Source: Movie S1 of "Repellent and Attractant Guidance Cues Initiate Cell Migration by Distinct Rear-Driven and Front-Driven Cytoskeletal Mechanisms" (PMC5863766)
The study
The authors film living Dictyostelium discoideum amoebae exposed to a steep gradient of a guidance cue, either the attractant cAMP or its repellent analog 8CPT, flowing from a glass micropipette. They track the cell edges frame by frame as cells lose symmetry and begin to migrate.

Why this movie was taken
It is the attractant example. A wild-type (AX2) cell, developed to the aggregation-competent state, was cooled on ice for 10 min so that it lost polarity, then filmed at room temperature while meeting cAMP. The cAMP source is beyond the bottom of the screen, out of view. Single panel, transmitted light (DIC, 63x objective), with no fluorescence shown. The picture has been rotated, hence the black corners. Two fixed black lines are reference marks for the upper and lower cell edges. One frame per second, 156 s in all, played at 10 frames per second. No clock or scale bar is printed.

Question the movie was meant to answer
When a non-polarized cell meets an attractant, how and when does each part of its edge move as migration starts?

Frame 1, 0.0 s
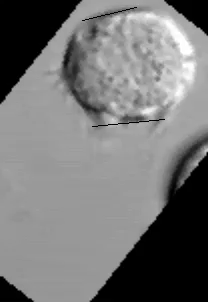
This is a single Dictyostelium amoeba, starved until it can aggregate, the stage at which cells normally crawl toward cAMP released by their neighbours. In such cells, cAMP receptors spread over the whole surface signal through G proteins and Ras. From other work, actin polymerization on the up-gradient side pushes out pseudopods, while myosin II in the cortex of the rear and flanks contracts and pulls the back in. Chilling has removed the existing front and rear, so the experiment can ask which edge moves first when a gradient reimposes an axis: the side facing the source, below the cell, or the side facing away.

At this moment the cell has no obvious front or rear. Its body is nearly round, suggesting cortical tension that is roughly even around it, and granules and vesicles fill the cytoplasm with no broad clear zone marking a dominant pseudopod. The edge is not entirely quiet: fine spikes, probably filopodia or retraction fibres, project from one flank, and small, thin irregularities lie along the source-facing margin. These could be remnants of earlier adhesion or minor protrusions, and one frame cannot say whether they are growing. Nor can it show whether cAMP has already reached the cell. Part of another cell lies nearby.

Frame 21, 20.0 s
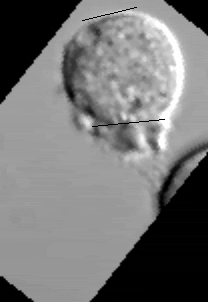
The cell has broken symmetry by protruding toward the source. Within the first 1-2 s small projections already cross the lower reference mark. The protruding area then grows almost continuously, and by 13-20 s it is an uneven, ruffled front reaching roughly a quarter of the starting cell diameter beyond the mark. The cell's granules mostly stay behind this zone, as expected if a dense actin network is pushing the membrane out, so cAMP signalling is probably already biased to this side. The marginal irregularities at the start were therefore probably early protrusions.

The rear holds its place until about 16 s and then starts to creep inward, covering only 2-3% of a diameter by 20 s. Front extension thus precedes rear retraction, and the cell is not simply being pushed forward from behind. The neighbour-facing flank moves inward throughout, and the spikes on the other largely disappear; cortical contraction or cytoplasm shifting forward could explain the narrowing. A change of focus at 11-13 s makes the outline look smoother and hides slight rear movement around that time. Fine strands now lie between the front and the neighbour, whose own edge has also become ragged, but their owner is unclear.

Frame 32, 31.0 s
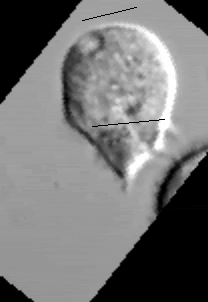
The cell is now clearly moving both ends: the rear follows the front. The rear edge, which had only begun to creep from its mark, withdraws by about a tenth of the starting cell diameter and speeds up from about 24 s, when the ragged front had gained little ground. Rear retraction therefore started about 15 s after the first protrusions. Myosin II contraction of the rear cortex is a likely cause, but tension from the advancing front could also pull it in; DIC cannot separate them.

From about 24 s, the front consolidates its several projections into one wedge that advances toward the source, tipped by a fine spike. One projection has probably outcompeted or merged with its neighbours. The flank beside it, away from the neighbour, loses its spikes and becomes straight, suggesting membrane and cortex under tension, while the neighbour-facing corner still carries a spiky side projection. By 29-31 s, granules enter the wedge's base, so cytoplasm is following the protrusion. A round clear vesicle near the rear, probably a contractile vacuole, has not emptied.

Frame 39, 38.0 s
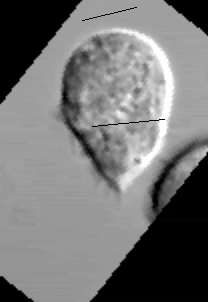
The cell is turning its narrow leading wedge into a broader, cytoplasm-filled front as both ends keep moving toward the source. The tip gains little until about 34 s, then advances by roughly a tenth of the starting cell diameter by 38 s. The rear withdraws by about half as much, mostly in the same few seconds, so the cell lengthens. The two ends now move together, but that cannot tell rear myosin contraction from pull by the front.

Beside the neighbour, the notch between the wedge and its side projection fills in by 36 s, and the ragged strands there disappear. This favours merging over outright loss of that projection. Granules spread through the wedge almost to its margin, showing that cytoplasm is following the front. Fine fibres along the opposite flank are probably retraction fibres or filopodia.

The clear rear vesicle shrinks from about 36 s and is gone by 38 s, consistent with a contractile vacuole expelling water, although movement out of focus is possible.

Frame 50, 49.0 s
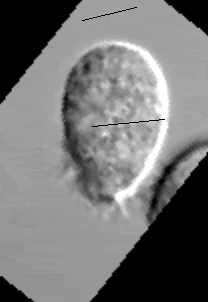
The cell has moved from stretching to true translocation: front and rear now advance together toward the source. Each travels about a tenth of the starting cell diameter, so the cell keeps nearly constant length instead of lengthening as before. The rear withdraws steadily and stays smoothly rounded, as expected for a contractile, myosin II-rich cortex, but this still does not exclude pull from the front.

The front advances less evenly, mostly at 42-45 s, and changes how it extends. Small ruffles appear from about 40 s along the flank facing away from the neighbour, which had been straight. By 47-49 s they have become a granule-poor lobe beside the old tip, probably new actin-driven protrusion, turning the point into a blunt front with fine filopodium-like spikes. The flank facing the neighbour stays smooth, so protrusion is restricted even within the leading half. Granules move forward behind the tip, showing that cytoplasm keeps pace.

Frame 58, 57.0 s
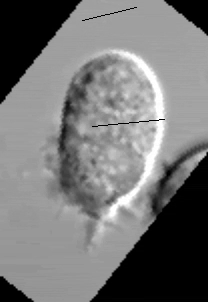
The cell is widening its leading half and launching new protrusions toward the source, while the rear keeps following. From about 50-52 s, a tapered, granule-free process grows from the tip, reaching by 57 s almost a third of the starting cell diameter beyond the granular body. Its lack of granules suggests an actin-filled spike or slender pseudopod; cytoplasm has not yet entered it. Beside it, from about 52 s, a fan of fine spikes spreads along the neighbour-facing side of the tip, so protrusion is no longer confined to the opposite side.

Granular cytoplasm meanwhile fills the flank facing away from the neighbour, which bulges outward, with ruffles and fine projections along it. The protrusive activity seen there earlier has thus become a stable broadening of the front. The rear half narrows slightly as the rear edge withdraws steadily by just under a tenth of a diameter, so contents are probably shifting forward. Rear cortical contraction could drive that flow, but protrusion could also draw the cytoplasm in. Because the tip outpaces the rear, the whole cell lengthens again, so the earlier near-constant length was only temporary.

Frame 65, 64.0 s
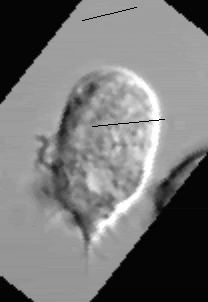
The rear is now retracting faster, so the whole cell translocates toward the source. The rear edge withdraws about 15% of the starting cell diameter in 7 s, most of it after about 59 s, compared with just under a tenth over the previous 8 s. Stronger myosin II contraction in the rear cortex or weakening adhesion could explain this, though pull from the front remains possible.

Granular cytoplasm enters the base of the narrow process, turning it into a cone that still carries a thin, filopodium-like tip. Both cone and tip gain about a fifth of a diameter, so the cell lengthens only slightly and protrusion is being converted into body movement.

The flank facing away from the neighbour keeps protruding: it bulges further, and a ruffle there becomes a curled projection by 62-64 s. The neighbour-facing flank is smooth toward the rear, but fine granule-free spikes persist along its leading part, beside the cone, so both sides of the front are protruding. A clear, irregular zone becomes prominent within the leading half from about 59 s, possibly a filling contractile vacuole, although an organelle entering focus would look similar.

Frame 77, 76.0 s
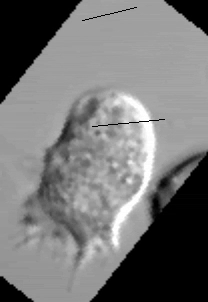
The cell is turning its pointed front into a broad one with several protrusions, while its rear keeps withdrawing. The neighbour-facing side of the cone, which had carried only fine spikes, pushes out from about 68 s, and by 72 s a blunt, ragged front lies between it and the old tip. Thin spikes there have thus given way to a broader protrusion that granules enter. The opposite flank sends out fine, filopodium-like projections from a thin lobe, and its curled projection shortens after about 70 s as granular cytoplasm bulges into that shoulder. Actin assembly has probably spread across the up-gradient side.

The rear withdraws by about a fifth of the starting diameter, mostly before 70 s. It slightly outpaces the tip, so the granular body shortens as its leading half widens. Rear contraction may be squeezing cytoplasm forward, though protrusion could also draw it in.

The clear zone near the front fades gradually, so vacuole discharge is uncertain. An oval structure near the rear, clearer from 66 s, may be a refilling contractile vacuole.

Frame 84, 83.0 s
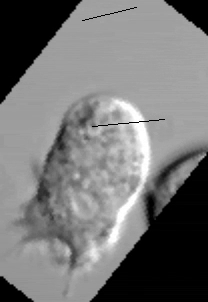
The cell is committing cytoplasm to its broad front, while rear retraction slows sharply: the rear withdraws only about 4% of the starting diameter, and the thin tip advances by a similar amount. On the side away from the neighbour, granules enter the previously thin lobe and blur its boundary with the body, clearest from 80 s. The base of the old tip fills too, leaving two prongs joined by a curved margin. Local actin assembly probably made this space first, with cytoplasm then flowing in.

The body also shifts away from the neighbour. The neighbour-facing flank draws inward while the concave opposite flank fills out and straightens. Cortical contraction on one side could push contents across, but the new lobe could equally draw them in.

The rear oval becomes patchy and indistinct, while a pale, ring-like oval sharpens in the leading half by 83 s. Contractile vacuole discharge and filling could explain these changes, but so could organelles moving through focus.

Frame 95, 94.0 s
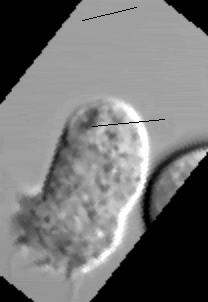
The cell is turning a patchwork of protrusions into a single broad leading region, while its translocation nearly stalls: the rear withdraws only about 3% of the starting diameter in 11 s. The curved gap between the two prongs fills, and the lobe away from the neighbour becomes granular. The boundary between lobe and body, still distinct at 88 s, is largely gone by 90 s. Actin-driven protrusion probably spread the lobe first, and opening or thinning of a cortical barrier may then have let cytoplasm enter. Cytoplasm rising into focus could contribute.

Protrusion is again restricted to part of the front. The neighbour-facing margin, ragged at 83 s, becomes smooth and rounded as far as the base of the old tip, whereas the opposite lobe stays spiky. The flank behind that lobe straightens and loses its fine fibres, suggesting a tense cortex. The thin process persists toward the source.

The pale oval loses its outline by about 87-88 s without clearly shrinking, so vacuole discharge remains unproven. The neighbour bulges smoothly toward this cell.

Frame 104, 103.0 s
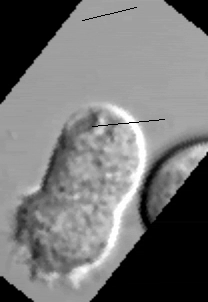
The cell is remodelling its front and ends its stall by resuming slow translocation. The rear stays almost still until about 98 s, then withdraws by about 4-5% of the starting diameter by 103 s. The front edge shifts a similar distance toward the source.

Granular cytoplasm fills the notches along the front, and the ragged lobe away from the neighbour loses much of its outward reach, especially from 100 s. It becomes a rounded, granule-filled bulge with a shorter fringe. Local actin-driven spikes are probably being absorbed as cytoplasm advances between them, while some protrusions retract. Rear movement restarts as this side lobe is reined in, though one occurrence cannot show that the two are linked. The thin process toward the source fades by 98-100 s; it may have retracted or merged, or left focus. By 102-103 s, a small, granule-poor ruffle appears near its former base, suggesting renewed local actin assembly.

A shallow waist persists between the rear and the rounded leading half. Flank cortical tension could maintain it, but front widening alone could also produce this shape, so rear-driven flow remains unproven.

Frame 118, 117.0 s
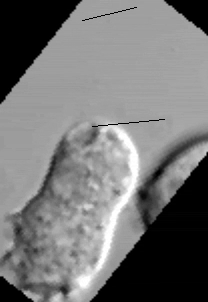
The cell has resumed translocation and has now moved almost one full starting diameter: its rear edge reaches the mark where its front edge began. The rear withdraws about 15-17% of a diameter in 14 s at a nearly even pace, a little over 1% of a diameter per second, staying smooth and rounded. The granular front also keeps advancing, so near-constant length again seems to accompany movement, although the foremost edge is now close to leaving the field.

The waist on the neighbour-facing flank stays almost fixed over the substrate while the rear approaches it. The rear portion therefore shortens and narrows slightly, and cytoplasm has probably passed through into the front. Rear myosin II contraction would fit, but pull from the front is not excluded.

On the opposite flank, the sharp notch fills to a smooth slope by about 112 s, while new pointed projections appear ahead of it, so actin protrusion remains concentrated in the leading half.

From about 108 s, fine strands lie between the cells and the neighbour's rounded edge becomes angular, probably a new protrusion; contact is uncertain.

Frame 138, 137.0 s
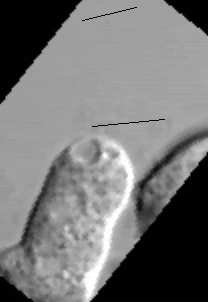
The cell keeps translocating. Its rear withdraws slowly at first, slowest beside a rounded vesicle until about 124 s, then smoothly, for a total of roughly 14% of the starting diameter. The front leaves the field during this interval, so its advance can no longer be compared with the rear's.

The flank away from the neighbour shifts its activity forward. Its ragged shoulder rounds up by 124-127 s and is drawn into a smooth, straight edge by about 130 s. Ahead of a sharp corner, the remaining side projection becomes a broad, granule-filled lobe. Actin-driven protrusion probably persists only near the front, while myosin II-based cortical tension smooths the flank behind it, though neither is visible in DIC. The neighbour-facing waist stays almost in place as the rear approaches, so cytoplasm is probably still passing forward through it. The neighbour pushes a granule-poor lobe toward this flank from about 119 s, and granules fill it by the end of the interval.

The vesicle, just inside the rear edge, becomes sharply outlined and travels with the rear. It is probably a contractile vacuole refilling, although better focus could contribute; in other work this organelle sits at the rear of migrating Dictyostelium cells (PMC9344532). No discharge is seen.

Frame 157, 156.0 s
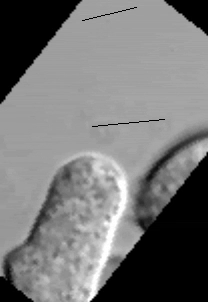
The cell ends the movie as a persistently migrating cell, its rear withdrawing by about 13% of the starting diameter and speeding up after about 146 s. The rear bulge narrows while the flank ahead of it hardly moves over the substrate, so the waist is lost and that flank becomes nearly straight. Cytoplasm is probably still moving forward from the rear, driven by myosin II contraction there, pull from the unseen front, or both.

The rear vesicle, still outlined at 151 s, shrinks against the rear edge over the next 2 s and is gone by 154 s. This fits a contractile vacuole expelling water through the rear membrane, more convincingly than the earlier fading outlines, although focus drift could contribute. Rear retraction was already accelerating, so discharge did not start it.

On the opposite flank, the side lobe rounds and draws back from about 150 s, suggesting that lateral protrusion is being suppressed. Across the movie, this cell's front moved first and its rear followed about 15 s later.

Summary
Aggregation-competent Dictyostelium cells sense cAMP through surface receptors. From other work, signalling biases actin assembly to the up-gradient side and myosin II contraction to the rear. This chilled cell starts nearly round. Small projections emerge toward the source within 1-2 s and form a ragged front by 13-20 s. The rear starts to creep at about 16 s and clearly follows by 24 s, while the front consolidates into one wedge and the cell elongates (38 s). From about 40 s both ends advance, with phases of further lengthening. The rear withdraws fastest around 59-70 s; the front then splits into several projections (76 s), and rear withdrawal slows and nearly stalls from about 85 to 98 s. Granular cytoplasm repeatedly enters protrusions that begin nearly granule-free, as expected if actin assembly first extends the edge. Translocation then resumes, and the rear crosses the original front mark at about 117 s. By 156 s the rear has travelled about 1.3 starting diameters and remains smooth, with protrusion mostly confined to the leading half.

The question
The movie answers partly. For this cell the order is clear: the source-facing edge moves first (1-2 s, well established by 13-20 s) while the rear stays near its mark. The neighbour-facing flank moves inward by 20 s. Rear withdrawal starts at about 16 s and is obvious by 24 s. By 38 s both ends have left their marks, and from then on they move together, though unevenly. So migration starts by front protrusion, with the rear following about 15 s later. Two companion films from the study support a role for the cue: a round cell with labelled actin also protrudes first, its actin gathering on that side while the rear is still in place, whereas a repelled cell withdraws its rear before its front advances. The movie cannot show when cAMP arrived, whether the rear contracts or is pulled, or whether other cells behave alike. The front's late movement is unseen because it leaves the field.

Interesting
1. Protrusion is lopsided. The flank away from the neighbour carries the larger and longer-lasting ruffles. The facing side protrudes only near the tip: spikes at about 20-33 s and 52-66 s, then a broader front at 68-83 s. The neighbour could limit protrusion, or the gradient could be oblique; DIC shading may exaggerate the difference. The pattern is moderately clear, its cause uncertain. Test: film isolated cells with actin and dye-gradient reporters, varying neighbour position.

2. The rear moves in bouts: fast at 59-70 s, nearly stalled at about 85-98 s. The front starts to branch near 70 s, so the stall comes some 15 s later, while the front is already consolidating. Competing protrusions might weaken coordinated pull with a delay, or rear adhesion or contraction might fluctuate. The bouts are clear, the link to branching weak. Test: correlate rear speed with myosin II, adhesion and traction imaging, including in myosin II-null cells.

3. A vesicle travels with the rear and disappears there at 151-154 s, probably a contractile vacuole discharging; in other work this organelle sits at the rear of migrating cells and may release cAMP there (PMC9344532). Retraction had already accelerated, so discharge did not trigger it. Moderately confident; focus drift is possible. Test: image dajumin-GFP in three dimensions during chemotaxis, mapping discharge sites.

